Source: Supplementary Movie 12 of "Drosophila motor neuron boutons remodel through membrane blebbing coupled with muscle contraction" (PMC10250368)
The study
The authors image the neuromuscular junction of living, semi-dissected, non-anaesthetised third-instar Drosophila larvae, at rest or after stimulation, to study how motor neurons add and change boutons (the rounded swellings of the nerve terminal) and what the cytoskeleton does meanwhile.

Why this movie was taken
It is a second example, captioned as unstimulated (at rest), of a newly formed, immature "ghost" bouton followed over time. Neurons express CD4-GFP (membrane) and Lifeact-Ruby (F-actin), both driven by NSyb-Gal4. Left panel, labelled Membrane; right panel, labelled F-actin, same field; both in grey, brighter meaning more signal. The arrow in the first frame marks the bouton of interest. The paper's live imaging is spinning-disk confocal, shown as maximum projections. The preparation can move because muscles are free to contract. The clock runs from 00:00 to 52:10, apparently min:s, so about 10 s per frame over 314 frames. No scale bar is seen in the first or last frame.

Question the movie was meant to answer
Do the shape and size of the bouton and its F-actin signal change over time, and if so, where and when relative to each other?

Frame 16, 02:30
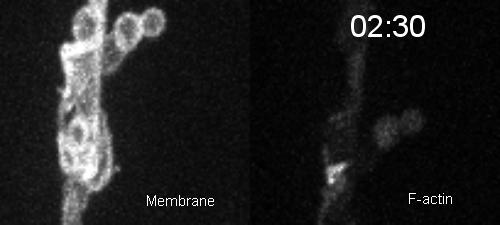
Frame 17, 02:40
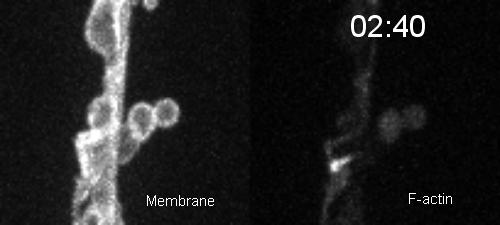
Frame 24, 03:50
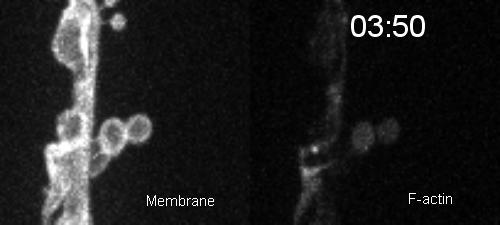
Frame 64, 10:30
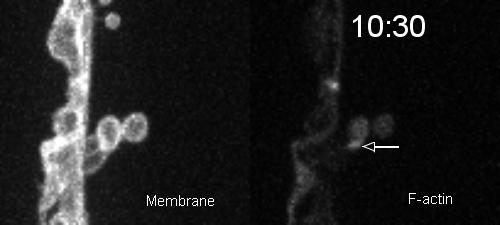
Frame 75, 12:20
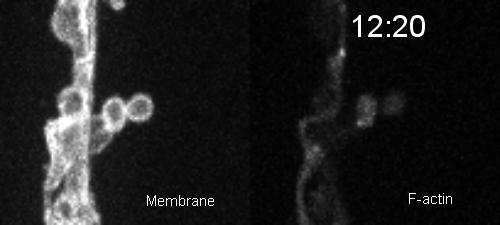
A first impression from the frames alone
The first actin arrival coincides with the fastest shrinkage, without an actin ring around the bouton. Seen: Lifeact-Ruby extends from the arbor side to the bouton at about 04:00-06:00, then condenses at its base by 09:20. The steepest size loss falls at about 04:00-05:30, before the compact basal patch exists. Lifeact never forms a lasting rim around the bouton. Established: in other cells a bleb expands poor in actin, then assembles a contractile cortex and retracts, usually within minutes. Inference: this bouton may retract through actin acting at its neck and base instead of around its whole surface, and on a far slower clock. The same timing could be coincidence, since later actin cycles have no matching size steps.

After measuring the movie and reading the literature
Nerve swelling shrinks without a visible actin shell
In two of two filmed shrinking nerve swellings, actin gathers at the stalk or base before filling in and forms no visible shell, but in neither does its arrival at the stalk come before the shrinking has begun.

Does actin arriving at the stalk of a newly formed motor neuron bouton make it shrink? The movies have no perturbation and never show actin with myosin, so cause is untested. The timing test that could be run does not support the claim.

What is seen: a Lifeact line extends along the presumed neck from about 03:40, is strong beside the base by 06:00, and becomes a compact basal patch at about 09:00. No actin rim is resolved in 2 of 2 shrinking boutons (Movies 12 and 11), although the membrane marker shows a clear edge in both. A thin cortex under the cytoplasmic Lifeact signal remains possible.

What fails: the steepest loss is not at 04:00-05:30. The ring contour gives a broad fast phase at about 04:40-09:00, and relative loss is faster again near 48-51 min, when the basal patch has faded. A width taken only on free sides falls from the first frames, before the line. The neighbouring bouton, without visible neck actin, narrows as fast over the first 40 frames, partly during tissue movement. Shrink rate does not follow neck or base actin consistently. Only later is shrinkage confined to the bouton with basal actin.

Movie 11 repeats it in part. A stalked bouton is stable for about 12 min, drifts, then collapses near 22-23 min around the brightest neck punctum; 56% of the area loss is done by frame 117, before strong actin entry. But only 1 of 7 neck flashes, the brightest, goes with collapse. The steepest fall comes about 48 s before that flash peaks. The correlation between neck actin and width loss over the movie vanishes without that single event. Movie 17 shows myosin II at neck and distal edge, so a neck-only mechanism is not established. Growth movies 6, 8 and 9 were viewed but do not test the point.

The paper already says actin accumulates as a few boutons shrink, and its Supplementary Fig. 8c stills show the neck line and basal patch. It shows myosin II at the foundation during shrinkage. It does not measure area, rate, lag or rim. The nearest outside result is an actin wave that pulls back the growth cone it approaches, lost on myosin II inhibition.

What is left as new is small: two shrinking boutons without a resolvable actin shell, one of which lost over half its area before actin filled it. Shrinkage first, with actin following, fits at least as well as neck contraction.

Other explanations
1) Non-specific early change (contraction, tension, focus, flattening) in both boutons: about 0.45 for the first 7 min of Movie 12. For: 2 of 2 boutons narrow equally. Against: later only one keeps shrinking.
2) Shrinkage first, actin follows, 0.45. For: narrowing precedes the line in Movie 12; in Movie 11 the steepest fall precedes the punctum peak and slow narrowing starts near f60. Against: the Movie 11 neck signal is already slightly raised (75-92) at f105-110, within its earlier flash range.
3) Thin cortical ring hidden by cytoplasmic Lifeact and projection, 0.35. For: maximum projections; the paper says accumulation 'at the membrane' and shows a myosin II cortex by super-resolution (Fig. 4b). Against: rim tests in 2 of 2 boutons with the membrane as positive control.
4) Contour artefact on the basal side exaggerating the f30-55 fall, 0.4 as a contributor. For: width and length fall less. Against: registered averages show real narrowing.

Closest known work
PMC10250368 (source, opened): same bouton, actin accumulation with shrinkage, neck line and base patch visible in Supp. Fig. 8c; left over here are the rate/lag test and the rim measurement. PMC5741660 (opened): nearest outside result; the growth cone is pulled back as an actin wave approaches along the neurite, and blebbistatin removes this pulling. Same: distal structure responds to actin coming along the process. Differs: growth cone displacement in cultured neurons, not bouton volume loss. PMC4632591 (opened): bleb model needing cortex retraction plus membrane shrinkage; no neck-actin mechanism. PMC8253594 (abstract only): cofilin-1 at leader bleb necks, depletion reduces bleb size. PMC4805541, PMC5372798, PMC13538037 (abstracts only): neuronal actin waves, no boutons.

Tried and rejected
First tracker failed because burned-in arrows moved its landmark; replaced by template tracking with 4 low-match frames excluded. Lifeact-filled width was too noisy as a size measure. Sequential-channel mismatch at jumps was corrected per frame or excluded. Lagged rank correlations in Movie 12 gave no consistent effect. First Movie 11 neck measure included arrow pixels, redone masked. Circular-shift test and flash count in Movie 11 weakened the earlier reading that Movie 11 is a clean replication; probabilities were lowered.

